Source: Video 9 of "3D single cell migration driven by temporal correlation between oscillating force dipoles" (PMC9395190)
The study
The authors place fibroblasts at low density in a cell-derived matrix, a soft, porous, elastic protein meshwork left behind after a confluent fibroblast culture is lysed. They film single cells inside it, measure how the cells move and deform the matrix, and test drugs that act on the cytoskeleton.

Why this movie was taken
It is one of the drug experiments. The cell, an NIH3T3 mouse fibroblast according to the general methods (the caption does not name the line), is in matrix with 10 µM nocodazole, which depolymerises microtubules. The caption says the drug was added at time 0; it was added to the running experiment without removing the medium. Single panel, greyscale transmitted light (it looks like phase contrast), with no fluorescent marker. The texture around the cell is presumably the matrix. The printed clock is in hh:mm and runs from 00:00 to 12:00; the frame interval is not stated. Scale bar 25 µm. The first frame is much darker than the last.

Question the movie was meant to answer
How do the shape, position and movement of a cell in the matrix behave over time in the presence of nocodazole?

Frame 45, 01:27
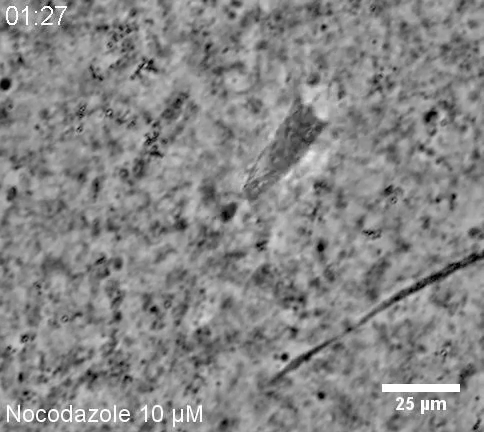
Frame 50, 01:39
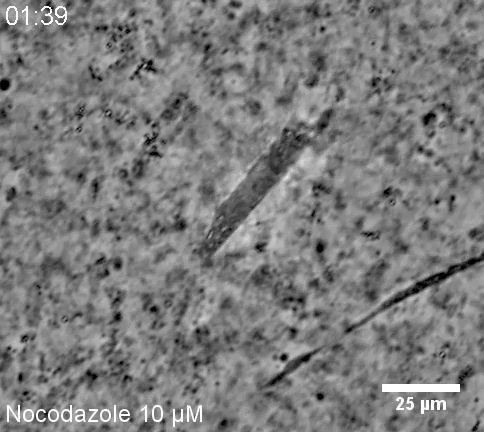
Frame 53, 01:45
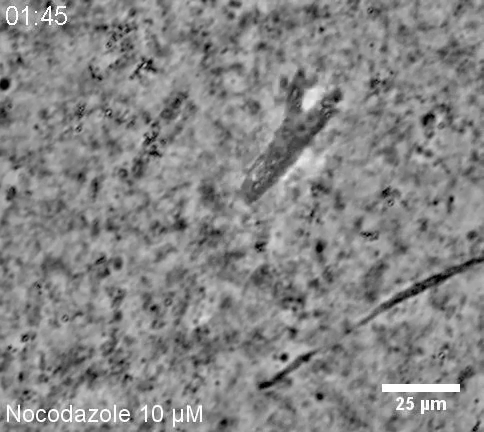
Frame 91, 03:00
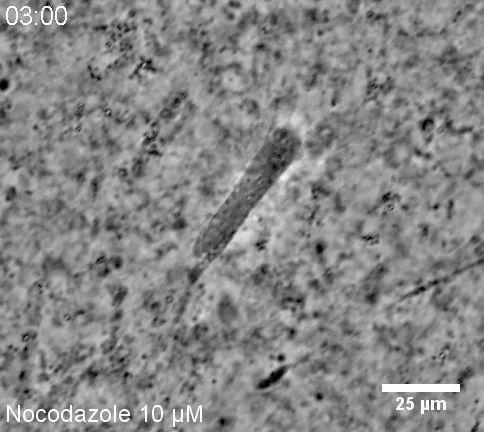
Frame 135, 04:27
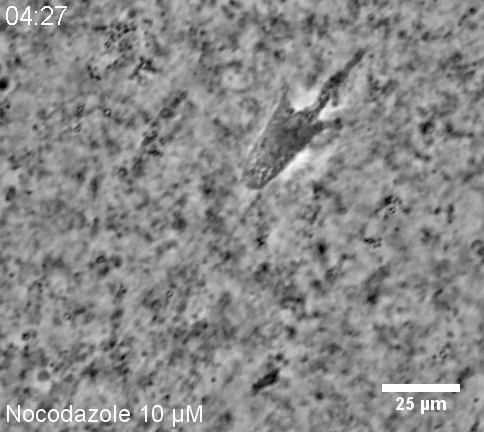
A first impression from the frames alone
The second cell may be migrating out of the field and leaving a torn tail, despite nocodazole. Seen: after the gap opens near 01:45, the body-side strand recedes toward the field edge for about two hours, roughly 50 µm in total, and is gone by about 04:00. Before the break, the thickest part also shifted toward that edge. Known: an elastic snap-back is usually fast and slows down, while a migrating cell can tear off an anchored tail. Inference: the long, steady withdrawal looks more like a cell body travelling away than recoil of a cut process. If so, one of the two cells keeps its direction in the drug, and non-migration would not be uniform. The cell body is outside the field, and a slow contractile retraction or gradual defocus would look similar.

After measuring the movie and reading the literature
Torn cell process withdraws unevenly; destination unseen
In one cell treated with a microtubule drug, a long process snaps and its body-side half withdraws out of view with a pause on the way, but because the cell body is never in the picture the movie cannot show whether that cell is migrating.

The decisive test cannot be made. The claim is that a second cell migrates away in nocodazole, but its body is visible in 0 of 361 frames, this is one process of one cell, and no other nocodazole movie or uncropped field exists. What follows concerns the process only.

At lower right a long thin process runs out of the picture. Between 01:39 and 01:45 it parts. The stranded lower piece stays and keeps changing shape; the other withdraws to the right. The reader's extent is about right: about 40 um by 03:40 and about 49 um to the edge.

The key premise, a long steady withdrawal, is not supported. Cytoplasm drains or thins just after the break. The strand then sits with its beads stationary, for 48 min at the cleanest threshold and at least 12 min at every threshold tried, with texture flow near zero from 02:09 to 02:36. From about 02:57 it leaves at about 0.46 um/min. This is not elastic recoil, as the reader argued, nor continuous towing.

In both boxes beside the strand the largest matrix steps coincide with the break and point away from the field edge. I infer release of a pulled anchorage. The shift starts slightly before the gap is visible, the far upper right moves too, and a later shift is partly field-wide, so this evidence is modest. Release occurs both in retraction and in migration and cannot choose between them.

Comparisons lean against migration without excluding it. The central cell loses protrusions reaching 11-21 um past a fixed point within 3-15 min, about four times in 84 min; its body looks stationary in the frames but my tracker could not confirm that. The Video 7 control's rear advances about 2 um/min for 50 min if its bar is 25 um. Against my reading: material shifted about 12 um toward the edge before the break, the strand never returned, and the paper's migrating cells themselves have near-zero-speed intervals, so a pause is weak evidence.

The paper reports that nocodazole stalls migration completely while back-and-forth movement persists; its tracks stay within about 50 um. It reports that protrusions rupture into nucleus-free cells, and Video 10 shows one. Nocodazole-treated dendritic cells are known to tear into motile pieces. A ruptured, retracting process is therefore ordinary. I put directed travel at about 30%, and a genuine new exception to the drug arrest at about 15%.

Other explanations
(1) Directed migration out of the field despite nocodazole: about 30%. For: pre-break shift, no return, 0.46 um/min lies within the range of moving cells in the paper (control 0.79 +/- 0.44 um/min). Against: the interruption (weak, see above); the paper's plotted nocodazole tracks stay within about 50 um of the origin, although a 40-49 um excursion would itself fit inside that range. Video 7's control rear tip covers 128 px in about 50 min, about 2 um/min if its bar is 25 um; n=1, and only 50 min could be tracked. (2) Passive elastic recoil: under 5%; withdrawal resumes after a pause. (3) Defocus or fading in place as the whole explanation: about 5%; the matrix stays sharp and the late segment shortens progressively, but fading of the faint thread contaminates the first phase. (4) The body-side piece is itself an anucleate fragment: about 5%, untestable; no nucleus is identifiable in it.

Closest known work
PMC9395190 (opened): nearest; same cells and matrix, protrusion rupture producing cytoplasts, nocodazole stalling. Differs: rupture is not tied to nocodazole and this cell is not described. PMC7265309 (opened, passages): nocodazole-treated dendritic cells in collagen fragment into motile pieces; in straight channels speed is only slightly reduced but direction changes often. Same: drug, rupture, retained movement along one axis. Differs: leukocytes, not fibroblasts in cell-derived matrix. PMC6863396 (opened, passages): RhoA-driven rear retraction in cell-derived matrix, cancer cells; no nocodazole in passages read. PMC12341899 (opened, passages): amoeba cytoplasts; cites enucleated fibroblasts migrating in cell-derived matrix. PMC10881163 (abstract only): fibroblasts show irregular, abrupt retractions of a narrow trailing edge. Left as new: only a single unreported example of a ruptured, interrupted retraction in a nocodazole-treated fibroblast; persistent migration is not shown.

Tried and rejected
First kymograph path lay about 12 px off the strand. First tip detector returned no values. A linear fit to the whole withdrawal (0.24 um/min, rms 3.65 um) hides the pause, and fits inside the first phase (0.098 um/min) are unreliable because of threshold hops. Low-threshold tips are captured by matrix texture. Correlation tracking in the 'below gap' box failed (r<0.2). Video 7 segmentation failed after frame 31. The central-cell activity centroid is not a valid body tracker. No strand re-entry found. Seven literature searches surfaced nothing closer.

